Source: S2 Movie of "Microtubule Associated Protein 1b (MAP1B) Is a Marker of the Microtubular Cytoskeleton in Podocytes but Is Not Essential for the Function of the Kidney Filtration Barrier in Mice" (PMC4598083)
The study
The authors ask which microtubule-associated proteins podocytes of the kidney filter express, where one of them (MAP1B) sits in the cell, and whether mice need it for kidney filtration. Part of the work uses an immortalized human podocyte line with a temperature-sensitive SV40 T gene: cells proliferate at 33°C and differentiate at 37°C.

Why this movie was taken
To watch the cytoskeleton itself in living cells. Differentiated podocytes stably express GFP fused to alpha-tubulin by lentiviral transduction, so the signal reports tubulin and the microtubules built from it. No drug or other treatment is mentioned. Single panel, greyscale GFP fluorescence, 20x objective on a live-imaging incubator microscope (Nikon BioStation IM). 67 images over about 16.5 h by the printed clock, about 15 min apart, played at 4 frames per second. A 10 µm scale bar is at lower left. S1 Movie has the same caption.

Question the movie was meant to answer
How is the microtubule cytoskeleton arranged in differentiated cultured podocytes, and what, if anything, happens to its arrangement over hours?

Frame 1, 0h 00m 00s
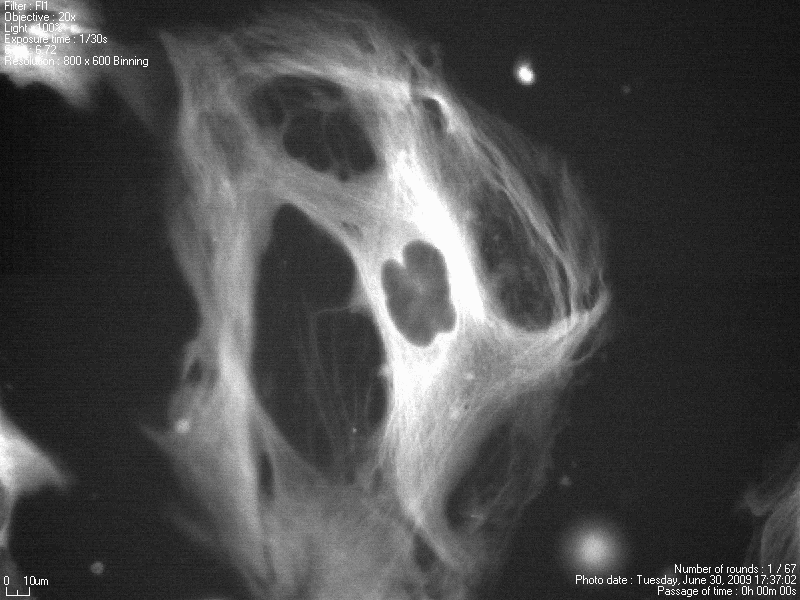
Podocytes wrap the kidney's filtration capillaries. In the body, microtubules run through the cell body and its major processes, giving mechanical support and serving as tracks for transport, while the interdigitating foot processes rely mainly on actin. Microtubules are polymers of alpha/beta-tubulin that grow and shrink within minutes, and associated proteins such as MAP1B can stabilise or bundle them. GFP-alpha-tubulin marks both polymer and free subunits here, so sampling every 15 min or so will miss single growth events but can show whether whole bundles are moved, dissolved or rebuilt in untreated cells.

At the start, one very large, flattened cell, probably a single podocyte since only one nucleus is evident, has a strongly uneven array. Its lobed nucleus excludes tubulin and sits in the densest part of the network, where thick cytoplasm adds to the signal. From there, broad tracts of aligned microtubules run lengthwise and join side branches, while finer filaments curve along the far edge. These tracts frame several tubulin-poor areas. A few thin, bent filaments cross the largest one, suggesting a very thin sheet of cytoplasm with sparse microtubules, although a real opening spanned by fine strands would look similar. Whether this pattern is stable cannot be judged yet.

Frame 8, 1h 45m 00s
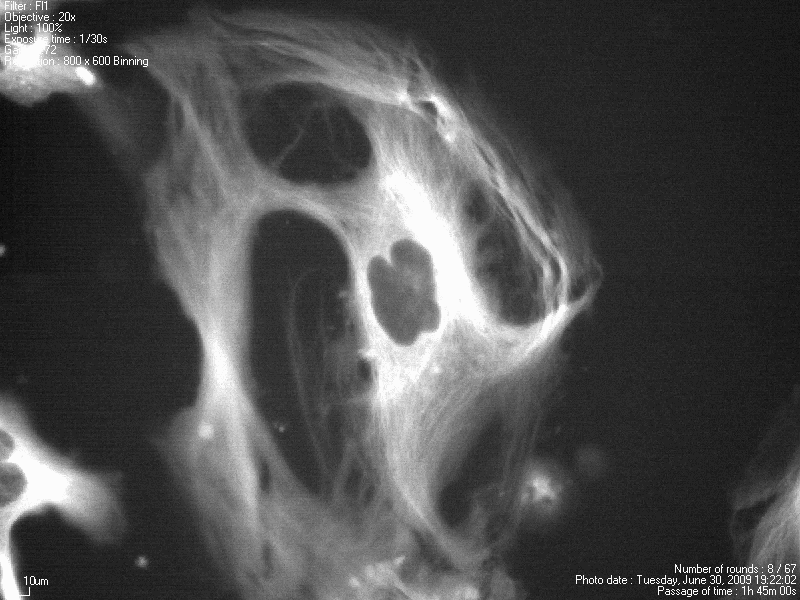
The podocyte reshapes its microtubule tracts while keeping their overall plan. The same broad bundles still frame the same tubulin-poor areas around the notched nucleus. Since single microtubules turn over in minutes in most cells, this probably reflects bundles renewed or stabilised in place.

Over about 1.5 h, the long tract on the side away from the nucleus loses its small outer loop and narrows into a compact, smoothly concave waist. Its signal rises there, most simply because existing microtubules are packed closer together. Actomyosin tension between adhesion sites could draw it in, though actin is not labelled. The rims of the two largest tubulin-poor areas also become rounder, and the mesh in the smaller one thins to a few strands.

In the largest area, fine filaments persist and one still bends in a hairpin. A strand stretched across a hole should straighten, which favours thin cytoplasm. A neighbouring cell, meanwhile, advances toward this podocyte, its pointed process broadening into a blunt front.

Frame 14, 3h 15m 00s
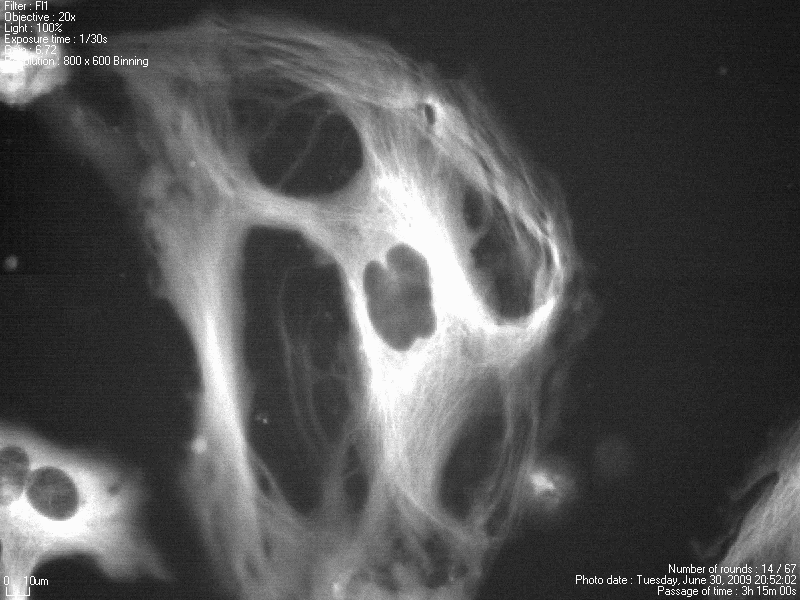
The podocyte is drawing in its margins while its main microtubule tracts hold their plan. Its pointed corner on the nuclear side withdraws early in the interval, leaving a smooth arc with the peripheral bundles curved along it and only faint material outside. On the opposite side, the shoulder below the waist shrinks gradually, so the compact tract lengthens. Probably some adhesions let go and actomyosin pulls the edge back, with the microtubules rearranged along with it.

At the base, tracts separate around clearer tubulin-poor windows. In the largest area, the fine filaments shift and loop but stay curved, further favouring a thin sheet over a hole.

The advancing neighbour spreads into a broad front, bringing several rounded, tubulin-excluding bodies into view. They look like multiple nuclei or one deeply lobed nucleus, and they rearrange between 15-min images, possibly moved by dynein and kinesin. The large podocyte's notched nucleus barely turns, so it seems more firmly anchored.

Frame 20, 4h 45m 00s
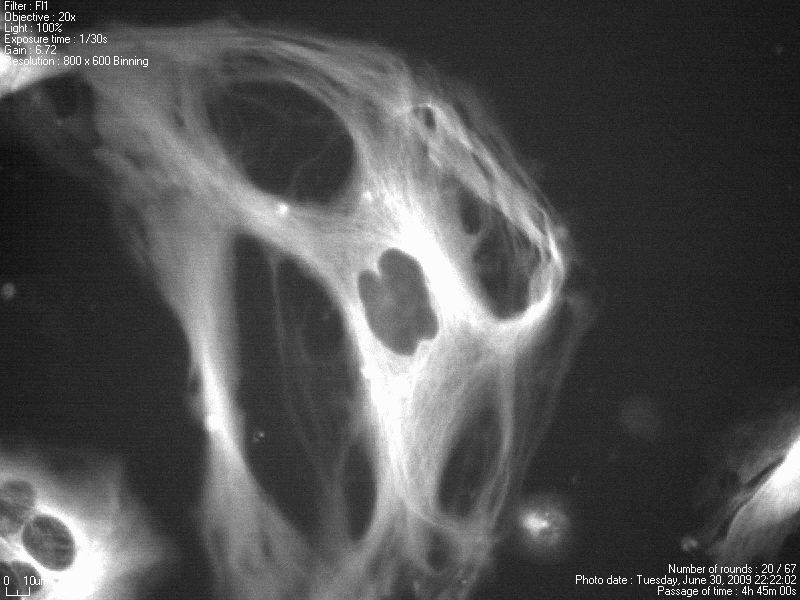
The podocyte is now remodelling in opposite directions at once: tightening along its sides while its far end, away from the base, spreads toward a neighbour and its basal sheet draws back. The waist tract narrows steadily as its lower shoulder draws in, leaving an hourglass of converging microtubules, which fits continued actomyosin tension between anchored ends. A small round bright body that had sat on the shoulder is carried into the tract, so the brightest point there is not only packed microtubules. At the base, the sheet closing the largest tubulin-poor area retreats by about 14 µm, lengthening that area.

At the far end, the margin and its aligned tracts shift outward toward a bright cell, and the adjacent window widens. The two cells seem to meet late, though one may simply overlap the other. On the nuclear side, where the corner had withdrawn, a faint pointed sheet takes shape, with fine filaments along its concave edge, so that margin is still active.

In the largest area, a faint veil briefly pushes in from the rim, and the filaments become fewer and straighter. Straight strands could span a hole, but the area stays brighter than the open substrate beside the cell, so very thin cytoplasm remains possible, glare aside.

The multilobed neighbour keeps its front spread while its nuclei travel about 20 µm parallel to the long tract. At least three separate bodies now show, with filaments crossing over or under them, which favours several nuclei over one lobed nucleus.

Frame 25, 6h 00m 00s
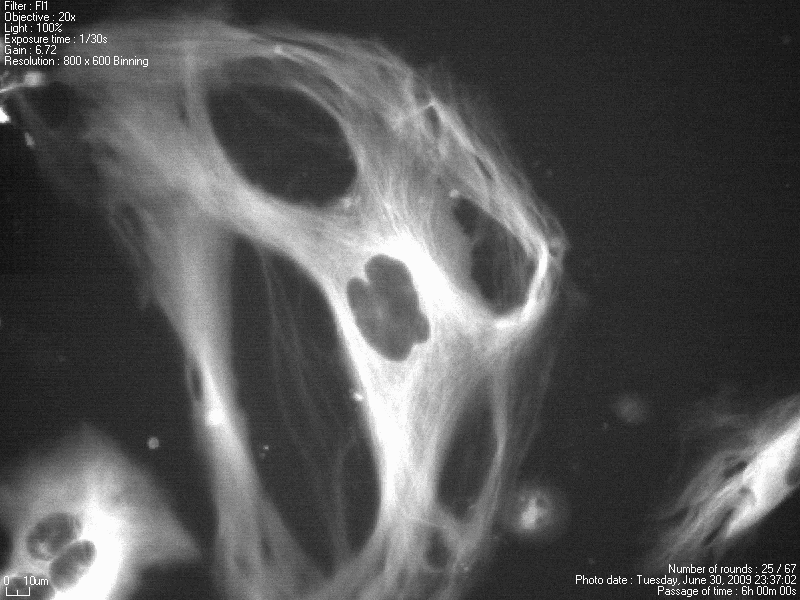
The podocyte keeps its main microtubule plan for another 75 min, while its base opens and thin connections and cell contacts change around it. The sheet closing the largest tubulin-poor area retreats by roughly another 12 µm, and the veil beside it thins to a few strands, nearly joining the smaller window to it. Loose filaments along the basal window's outer rim draw together into one strand, narrowing from about 9 to 6 µm, gathered either by bundling proteins or by a retracting membrane. Below the waist, the flared shoulder draws further in, leaving a more even, cable-like tract, as expected if tension persists.

The nucleus shifts about 5 µm toward the largest area and turns slightly, its notch keeping the same depth. The dense tract beside it draws back the same way, leaving a thin, even veil along the nuclear-side window by about 5h 30m. Filaments fade from the far-end window, and the faint pointed sheet on the nuclear side withdraws, so that protrusion was short-lived.

At the far end, the bright neighbour pulls away abruptly in the last 15 min, leaving bright remnants, while the podocyte's margin stays spread; the earlier contact was therefore probably weak.

Two other cells move closer. The multilobed one advances and its leading nucleus moves about 10 µm toward the podocyte, the nuclei tumbling over one another. The other extends splayed microtubule bundles at its front.

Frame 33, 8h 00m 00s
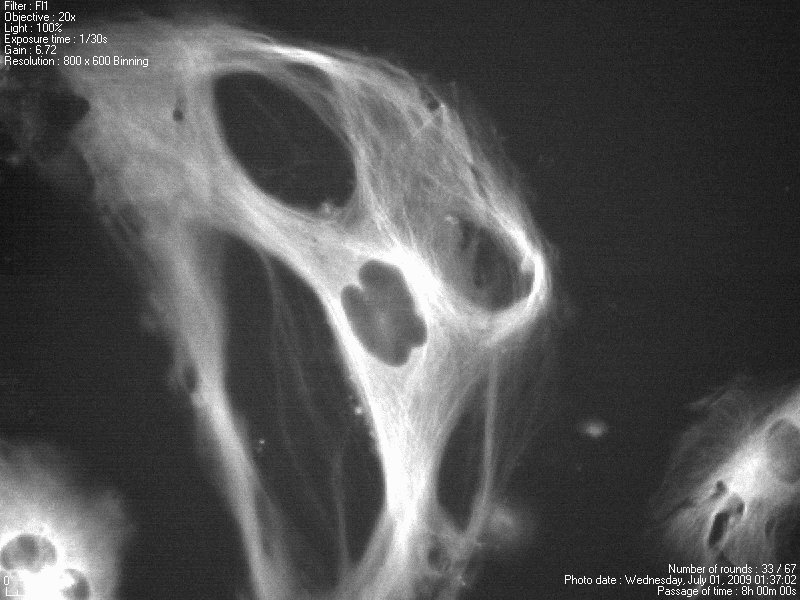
The podocyte keeps the same tract plan while it slims its strands and thins the cytoplasm between them. Below the waist, the long tract narrows further as its outer edge draws in, again as tension would produce. The bright spot in it that fades between about 6h 45m and 7h 15m is the small round body carried in from the shoulder, so its loss says little about the microtubules. Small ruffles now fringe the tract's outer side, so this tensed edge can still protrude.

At the base, the rim filaments of the basal window finish gathering into a single strand, about 4 µm wide by 6h 30m, and the sheet closing the largest area draws back almost out of view. On the nuclear side, the thin veil spreads over more of the tubulin-poor window, with fine crisscrossing filaments beside it. The nucleus and dense tract continue to shift away from this window, so the veil may be cytoplasm stretched thin behind them as well as cytoplasm spreading in.

The multilobed neighbour gives up its approach. Its front is scooped out into a curved arm by 7h, as if the membrane between two adhesions gave way; the arm then retracts and a broad, ruffled front replaces it. Its nuclei retreat, then partly return. The other neighbour fans out from a narrow bundle, bringing a probable nucleus into view.

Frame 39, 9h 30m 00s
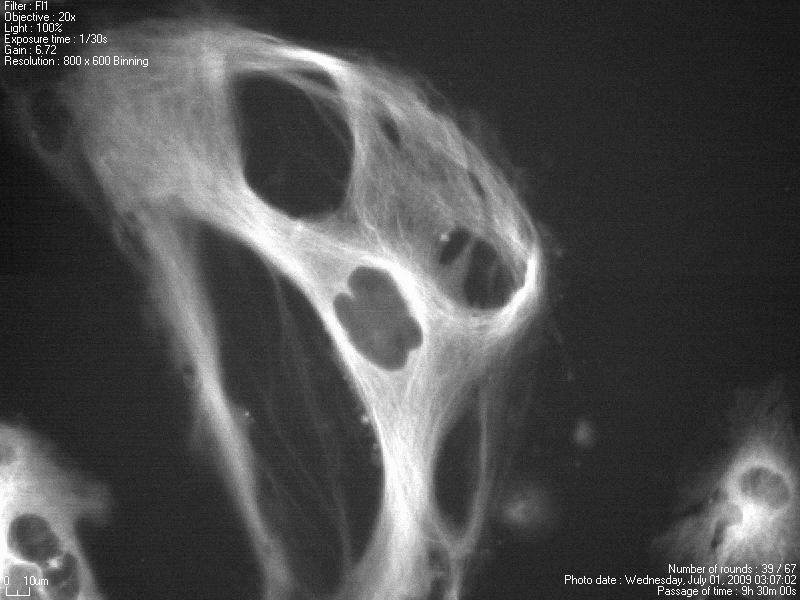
The podocyte keeps its main microtubule tracts while the thin cytoplasm between them gives way again. The veil that had partly refilled the nuclear-side window opens from about 9h into several clear compartments separated by thin struts, so that refilling was short-lived. A weak sheet stretched between stiff bundles might tear or thin this way, although filaments withdrawing from intact cytoplasm would also look dark.

The long tract keeps slimming, and the small gap along its outer edge nearly closes. Where it meets the far-end sheet, the junction moves outward, widening the largest area. The far-end window instead narrows as its outer rim moves in, so the podocyte is probably redistributing cytoplasm between its regions.

The multilobed neighbour repeats its earlier cycle: its front develops a gap, collapses to a curved arm by 9h, then refills into a blunt lobe within 30 min. This recurrence suggests repeated failure and regrowth of a thin front. In the other neighbour, the fan contracts while the nucleus moves toward it, keeping the microtubules around the nucleus dense.

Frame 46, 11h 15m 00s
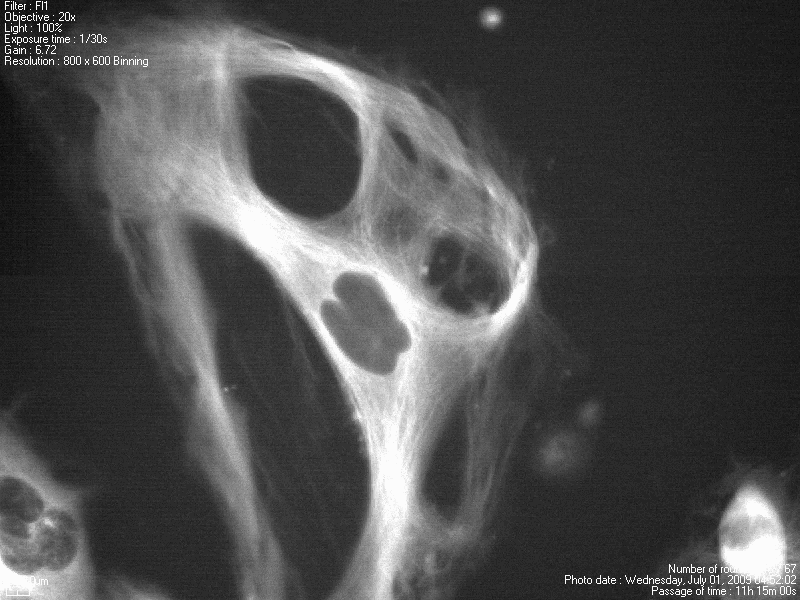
The podocyte holds its main tracts but builds a new thin margin beside the base. The single strand bounding the basal window widens steadily from about 10h into a faint sheet of splayed filaments. Membrane has probably spread outward, with microtubules growing or sliding into it. The long tract likewise loosens, as a faint strand separates along its outer flank.

The nucleus moves about 6 µm toward the long tract, and the dense cytoplasm around it moves too, so the largest area begins to narrow. Its notch narrows toward a cleft without becoming deeper, perhaps because the surrounding tracts squeeze the two lobes together, though a change in nuclear orientation could look similar. The nuclear-side window is less settled: its parallel struts give way to patches and then a branched mesh, so this cytoplasm keeps breaking and reforming between stable bundles.

The neighbour that had fanned out retracts fastest between 10h 30m and 11h, becoming compact and very bright as its microtubules are packed into thicker cytoplasm. Its nucleus still excludes tubulin and no spindle is visible, so loss of adhesion or early rounding before division are both possible.

In the multilobed neighbour, at least three oval nuclei regroup around a bright focus, possibly a centrosome, consistent with microtubule-based positioning.

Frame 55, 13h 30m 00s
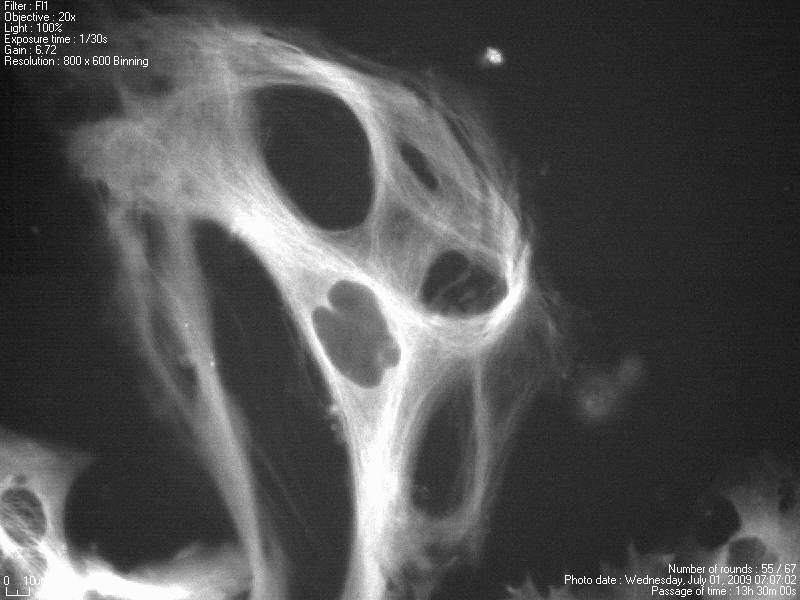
The podocyte consolidates its new basal margin, turning a loose sheet into a cable. The splayed filaments bounding the basal window draw together from about 12h, forming one bright strand by 13h, much as the rim had gathered before 6h 30m. Existing microtubules are probably drawn sideways, by bundling proteins or by a retracting membrane; a faint sheet remains outside. Meanwhile, the far-end shoulder pushes out as a blunt lobe, and the long tract beneath it splits as the gap along its outer edge reopens. The largest area narrows further, to about 40 µm across, as the nucleus and its dense cytoplasm move another 6 µm toward the long tract. In the nuclear-side window, the mesh is reduced again to a few struts. The nuclear cleft persists, and a small lobe opposite it becomes more distinct.

The compact neighbour respreads quickly between 11h 30m and 12h 30m, with an interphase-like nucleus still visible at 12h. This argues against the division I had considered and favours temporary loss of adhesion.

A dense microtubule arm enters from beyond the base at about 11h 30m and reaches the foot of the long tract by 12h. Dark substrate first separates it from the multilobed neighbour, so it probably belongs to another cell, though the two abut by 13h. The multilobed neighbour itself draws back and forms another concave margin.

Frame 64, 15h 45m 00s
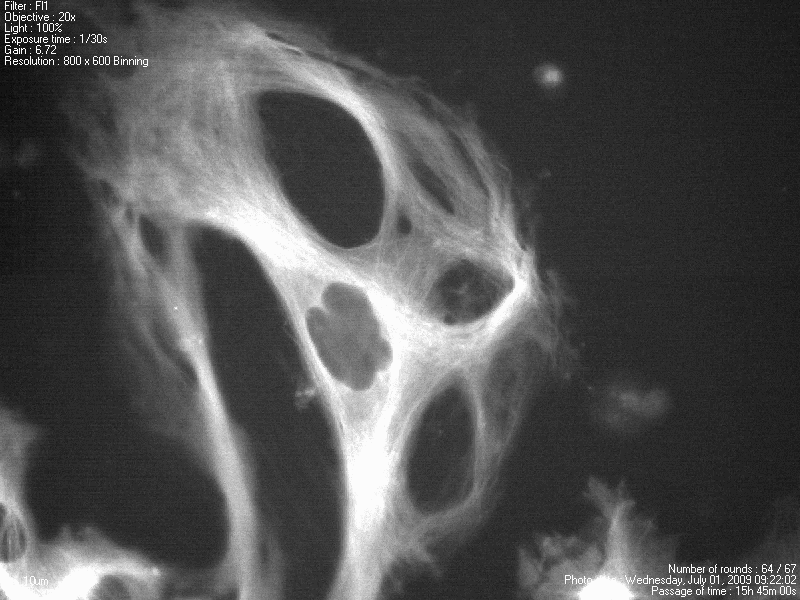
The podocyte still holds its main tracts after almost 16 h, but the basal cable loosens. From about 15h the cable dims and its upper part frays, while the faint sheet outside it shows more distinct filaments; a continuous strand still bounds the window, so the gathering I described last time is only partly undone. Crosslinks there may have loosened, or cytoplasm and microtubules spread outward again.

A thin veil likewise extends along the long tract's outer flank, and the gap beside it narrows to a slit, while the dense core brightens and tightens. The nucleus and its dense cytoplasm still edge toward that core, narrowing the largest area to about 30 µm. At the far end, the lobe merges into a broad sheet of aligned microtubules. The nuclear-side window partly refills as a small new clearing opens beside it, continuing the cycle of thin cytoplasm failing and reforming between durable bundles.

The multilobed neighbour and its nuclei withdraw. The dense arm lets go of the long tract's foot, leaving a short spur there by about 15h, and draws back to a lobe in which a separate tubulin-excluding body, probably its own nucleus, comes into view. Below the podocyte's base, a bright mass with jagged processes has formed by 15h 30m. The neighbour that compacted earlier is carried out of view by about 14h 45m, and a faint sheet remains there beside the mass, so these may be two different cells.

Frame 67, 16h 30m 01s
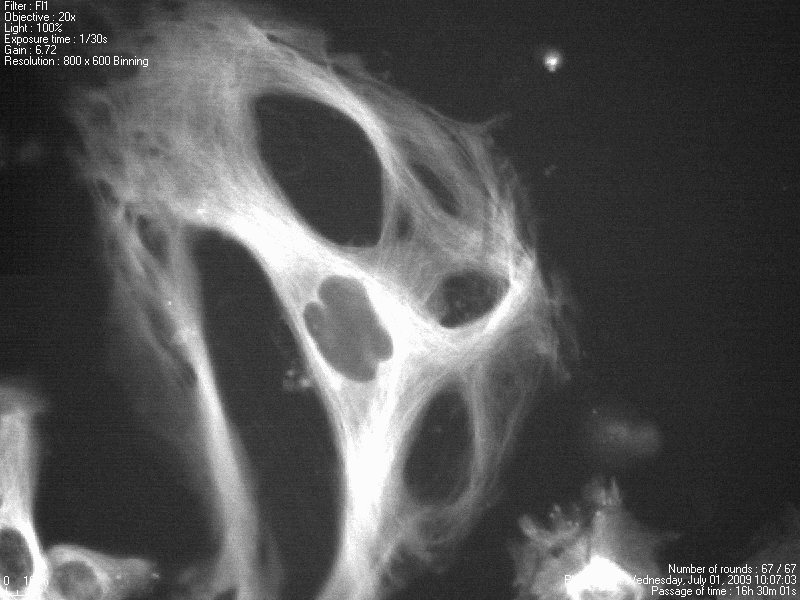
The podocyte ends the movie with its main tracts intact while its thin margins keep spreading. The veil beside the long tract extends toward the base, filling in the curve there while the slit stays narrow. On the nuclear side, the window shrinks further, the packed corner beside it dims and splays into finer filaments, and a small spike appears along the upper margin by the last image. Microtubules are probably fanning into advancing cytoplasm, though extension of the membrane itself is unlabelled.

The multilobed neighbour becomes a narrow column with a flared tip. Beside it, the lobe left by the retracting arm keeps its own tubulin-excluding nucleus, which supports a separate cell. The cell below the base stays compact, but its long process shortens into stubby, bright-tipped projections, so it is still contracted yet active at its edge.

Over 16.5 h, this podocyte combines durable bundles with labile cytoplasm between them, while its nucleus has travelled about 35 µm toward the long tract. Stabilising or bundling proteins such as MAP1B could support that durability, but this movie tests neither their role nor single-microtubule lifetimes.

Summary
Podocytes use microtubules, polymers of alpha/beta-tubulin, to support the cell body and major processes and to carry transport. GFP-alpha-tubulin shows one large, flattened podocyte with dense bundles around a notched nucleus and along broad tracts that frame tubulin-poor windows. This overall plan lasts 16.5 h, although single microtubules usually turn over within minutes, so the bundles are probably renewed or stabilised in place. From 0h to about 9h the long tract away from the nucleus narrows into a cable, probably under actomyosin tension, and the basal sheet that closes the largest window retreats almost 50 µm, out of view. The nucleus then continues toward the long tract, about 35 µm in all, and the largest window narrows again. Thin regions are more labile: the nuclear-side window shrinks until about 8h, reopens from 9h, then shrinks to about a third of its first area. The basal rim gathers into a strand by 6h 30m, splays from 10h, regathers by 13h and loosens after 15h. Veils advance along the long tract late on. Neighbours respond independently: the multilobed cell repeatedly loses and rebuilds its front, while another fans out, compacts by 11h and respreads by 12h 30m.

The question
The movie answers this partly. Microtubules form dense perinuclear arrays, long aligned bundles and finer networks that curve or splay at margins (0h, 8h). The same main tracts are recognisable at 0h, 4h 45m, 8h, 13h 30m and 16h 30m, with no wholesale disassembly. What changes over hours is their packing, width, position and the thin mesh between them: the long tract slims, windows clear and change size, and marginal filaments gather and splay. Fifteen-minute sampling cannot show growth or shrinkage of single microtubules, and tubulin alone cannot separate polymer turnover from sliding or membrane movement. One podocyte dominates the field. In the companion tubulin movie (S1), another podocyte also has bundles framing windows, but it rebuilds its tracts and windows more extensively, so the framed layout recurs while the durability of individual tracts may not.

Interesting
1. The windows lose most filaments and gain smooth, concave rims, yet faint filaments still cross the largest one at 13h 30m. Its floor also stays brighter than pockets of bare substrate enclosed by neighbouring cells. Both favour a very thin sheet over an opening, though scattered light could add to the floor. In the companion actin movie (S3), dark slots in a podocyte's sheet come and go between images, so true openings remain possible. Endothelial cells can open transient tunnels limited by an actomyosin rim (PMC5490010). A membrane marker with TIRF or interference reflection imaging, then electron microscopy, would decide.

2. The podocyte's nuclear notch narrows into a cleft by about 11h without deepening, as the nucleus shifts and turns. A neighbour seems to hold at least three nuclei that keep moving. Microtubule pressure could shape the first. Failed cytokinesis could explain the second, since podocytes forced into mitosis often become multinucleate (PMC3624791). The shapes are clear, the causes speculative. DNA and lamin labels, ploidy measurement, and low-dose nocodazole or dynein inhibition would test them.

3. One neighbour contracts and respreads without visible division, and the multilobed cell's front collapses to an arm at least twice. This suggests cyclic adhesion failure and contractility, with moderate confidence. Strong illumination could contribute: in S3, also imaged at full light, a spread podocyte collapses between about 11h 30m and 12h 15m, although light was not tested as the cause. Paxillin and actin labels, myosin inhibition and reduced light would help.

